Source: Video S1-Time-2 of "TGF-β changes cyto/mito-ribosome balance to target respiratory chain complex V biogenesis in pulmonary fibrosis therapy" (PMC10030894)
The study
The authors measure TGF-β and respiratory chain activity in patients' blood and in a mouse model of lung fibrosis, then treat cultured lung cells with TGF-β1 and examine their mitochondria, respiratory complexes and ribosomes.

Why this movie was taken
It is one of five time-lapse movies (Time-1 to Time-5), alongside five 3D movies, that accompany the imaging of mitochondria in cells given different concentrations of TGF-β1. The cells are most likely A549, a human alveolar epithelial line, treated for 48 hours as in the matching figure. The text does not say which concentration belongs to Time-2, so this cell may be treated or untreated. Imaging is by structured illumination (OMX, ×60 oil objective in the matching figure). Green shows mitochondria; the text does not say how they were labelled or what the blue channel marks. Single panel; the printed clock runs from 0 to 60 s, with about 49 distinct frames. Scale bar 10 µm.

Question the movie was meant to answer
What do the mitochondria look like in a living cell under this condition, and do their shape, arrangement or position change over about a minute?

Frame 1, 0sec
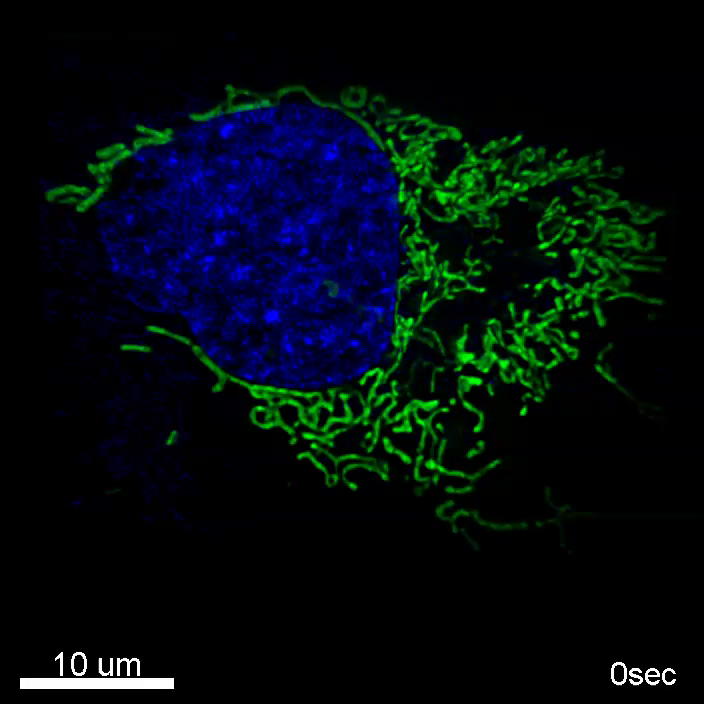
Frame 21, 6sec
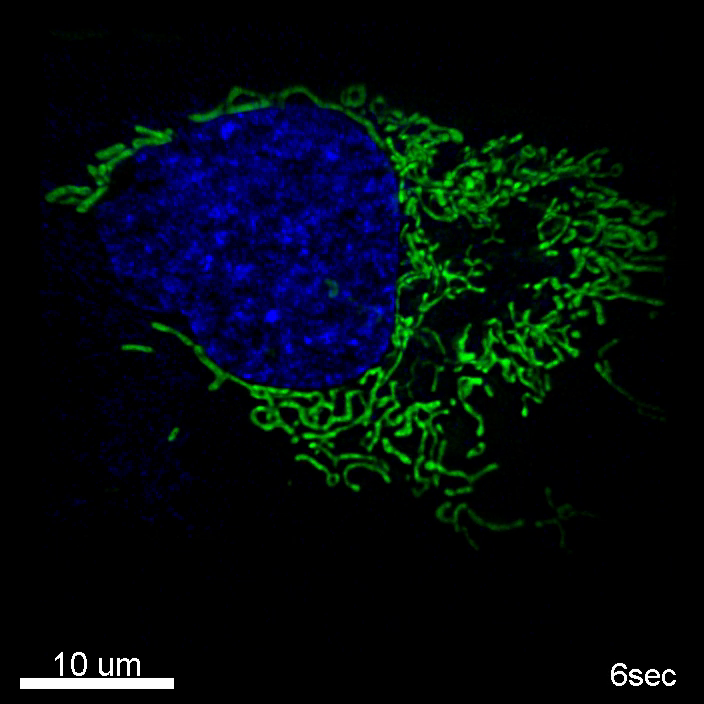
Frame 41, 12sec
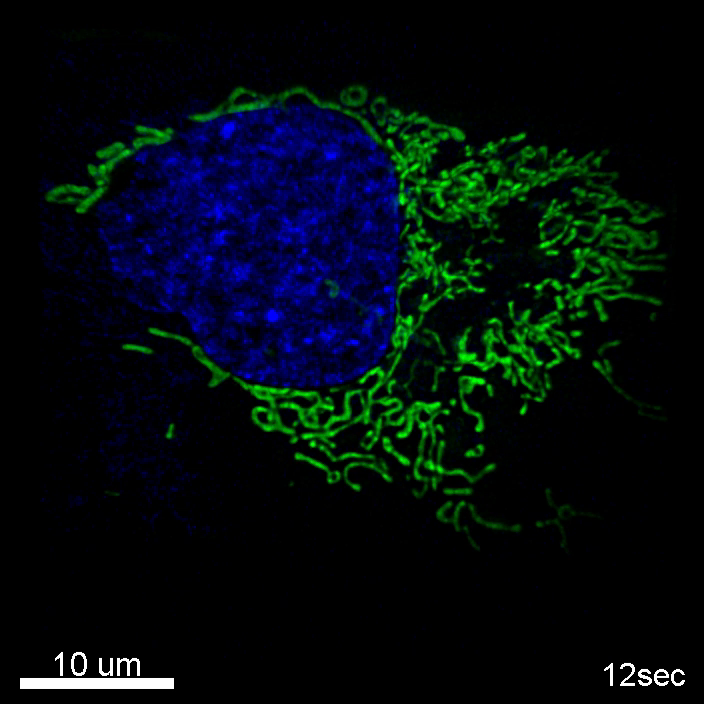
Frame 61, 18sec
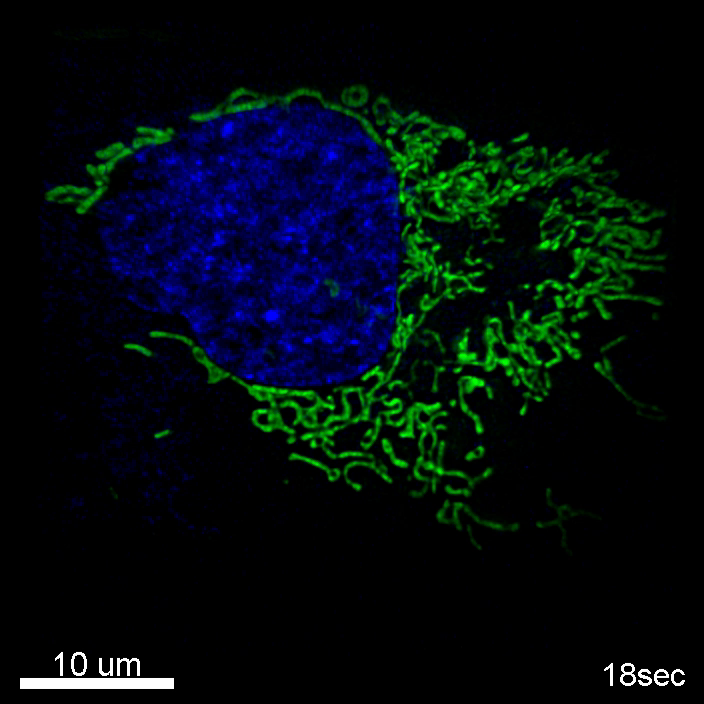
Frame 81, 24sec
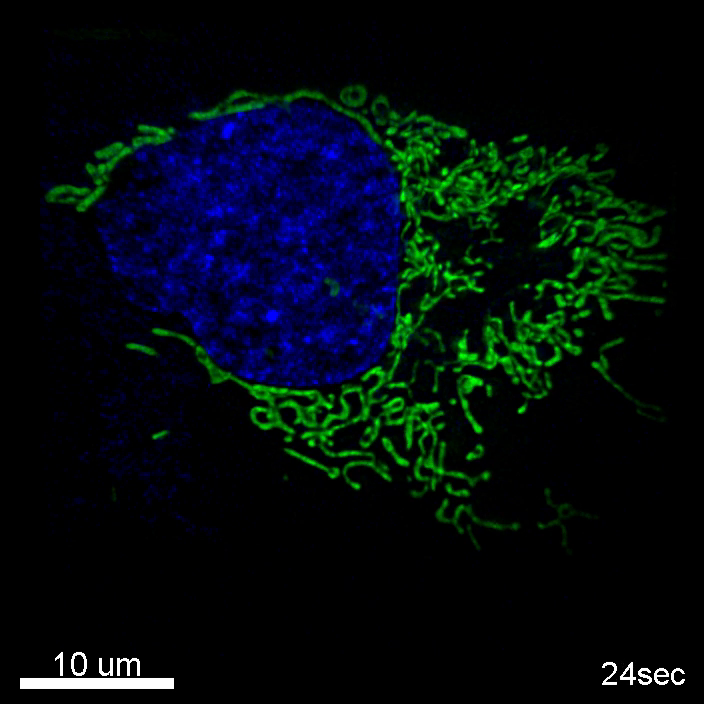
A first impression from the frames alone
Mitochondrial bodies within the nuclear outline: a comma rounds into a hollow body while a looped thread beside it becomes visible. Frames: the comma is present from 0 s and by about 50 s is a rounded body with a dimmer centre. A second looped or Y-like thread, barely visible at first, becomes clear from roughly 27 s and is sharpest after 43 s. In some frames around 7-14 s a faint line seems to run between the two. Both stay fixed relative to chromatin spots. Inference: mitochondria could lie in a deep nuclear fold or tunnel and change shape in that confined space, possibly as one connected thread. They could equally lie above or below the nucleus and be entering the section.

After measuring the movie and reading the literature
A mitochondrion within the nuclear outline rounds up
In one cell, one small mitochondrion seen within the nuclear outline curls from a comma into a rounded body in the last quarter of a minute-long movie; a 3D view of the same cell suggests it lies near mid-depth in the nuclear signal, possibly in a pocket, but this is not proven and similar things are already in print.

What could not be shown comes first. There is no nuclear envelope marker, no control mitochondrion known to lie on the nuclear surface (the movie limit stopped me), and the chromatin gap expected around a pocket was not significant. The idea that these mitochondria sit inside a nuclear fold is therefore open.

What is seen is real, in one cell. Two mitochondrial bodies lie within the nuclear outline. The larger starts as a comma and keeps its area, but in the last quarter-minute its aspect ratio falls from about 1.9 to 1.34. It looks hollow only weakly: the centre ends 3-9% dimmer than the rim, near the resolution limit. The fainter body is a branched thread present from the first frame. It sends an arm towards the comma, then opens into a loop, and brightens by 44-70% while the cell's total mitochondrial signal rises 2-4%. The reported line joining the two is not continuous above background.

The blue channel does not carry the pattern, so bleed-through is unlikely. Movement in depth, of the bodies or of focus, probably contributes: the comma, the thread and a patch of nuclear background all brighten together. That patch may hold a third small body, which I did not pursue.

Where are they? Mitochondria cross the nuclear outline in four of four other time movies, so overlap is ordinary in this series. The companion volume, Video S1-3D-2, is the same cell with the same bodies. Following the comma body as the volume turns gives a position near the middle of roughly 5 µm of nuclear signal. That favours a pocket, fold or tunnel, at about even odds. The nuclear extent is a projection, blurred in depth, and the mitochondria are thresholded surfaces.

The letter's text and Fig. 1h do not mention or resolve these bodies; its supplementary PDF was not available. The nearest opened paper shows mitochondria in nuclear space of heart cells and warns that light microscopy cannot tell pocket from nucleoplasm. Nuclear invaginations in tumour lines, fast rounding of mitochondria after uncoupling and swollen mitochondria in ordinary A549 cultures are also in print.

My reading: one mitochondrion, perhaps lodged in a nuclear indentation, rounds up. Cause and any link to TGF-β are untested. Live z-stacks with a lamin label would settle the position.

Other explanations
(1) Plain overlap above or below an unindented nucleus, about 40%. For: 4 of 4 other movies show mitochondria across the nucleus; no significant chromatin gap. Against: mid-depth by parallax in 1 of 1 cell, without a control. (2) Focal drift or movement in depth producing the brightening and the thread's 'becoming visible': about 65% as a contributor, compatible with either position. For: both bodies and the nuclear background box brighten together while the cell total is nearly constant; chromatin correlation declines slowly. Against it as the whole story: comma aspect ratio changes at constant area, and the thread's arm rearranges. (3) Mitochondrion free in nucleoplasm, under 5%: seen by EM in rat heart (PMC7140638); not testable here. (4) Bleed-through or reconstruction artefact, about 4%: shape independent of blue, persists a minute, recurs in the 3D stack. (5) One connected thread, about 10%: no bridge above background; an out-of-plane link is possible.

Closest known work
Nearest: PMC7140638 (passages opened): confocal images of rat cardiomyocytes show mitochondrial filaments deep in the nuclear space, and light microscopy could not separate invagination from nucleoplasm; EM showed both an invagination holding mitochondria and mitochondria without envelope. Same: mitochondria in nuclear space and the same ambiguity. Differs: heart cells, no rounding event. PMC9243388 (passages opened): review of nuclear invaginations, including type II with a cytoplasmic core, found in many tumour lines; it cites Lui et al. 2003 on HeLa nuclear tubules 'with the involvement of mitochondria' (title only). PMC5762872 (passages opened): tubular mitochondria become globular, ring-looking indented spheroids without fission within 10 min of uncoupler; same shape change, different trigger and site. PMC7993880 (passages opened): swollen mitochondria frequent in A549 in ordinary culture and stable for hours; no nuclear pocket in the passages read. Left as new: only the single live rounding event within a nuclear outline.

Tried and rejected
Continuous bridge between comma and thread: none above background. Significant chromatin gap under either body: not found, which counts against a wide pocket. Bleed-through: not supported. Surface-lying control from 3D-1: could not be opened. The green rise in the nuclear background box was noticed but not followed up. Link to TGF-β dose: not testable with one cell per condition. Searches for live mitochondria in nuclear tunnels gave no closer match, but match only titles and abstracts of open papers.

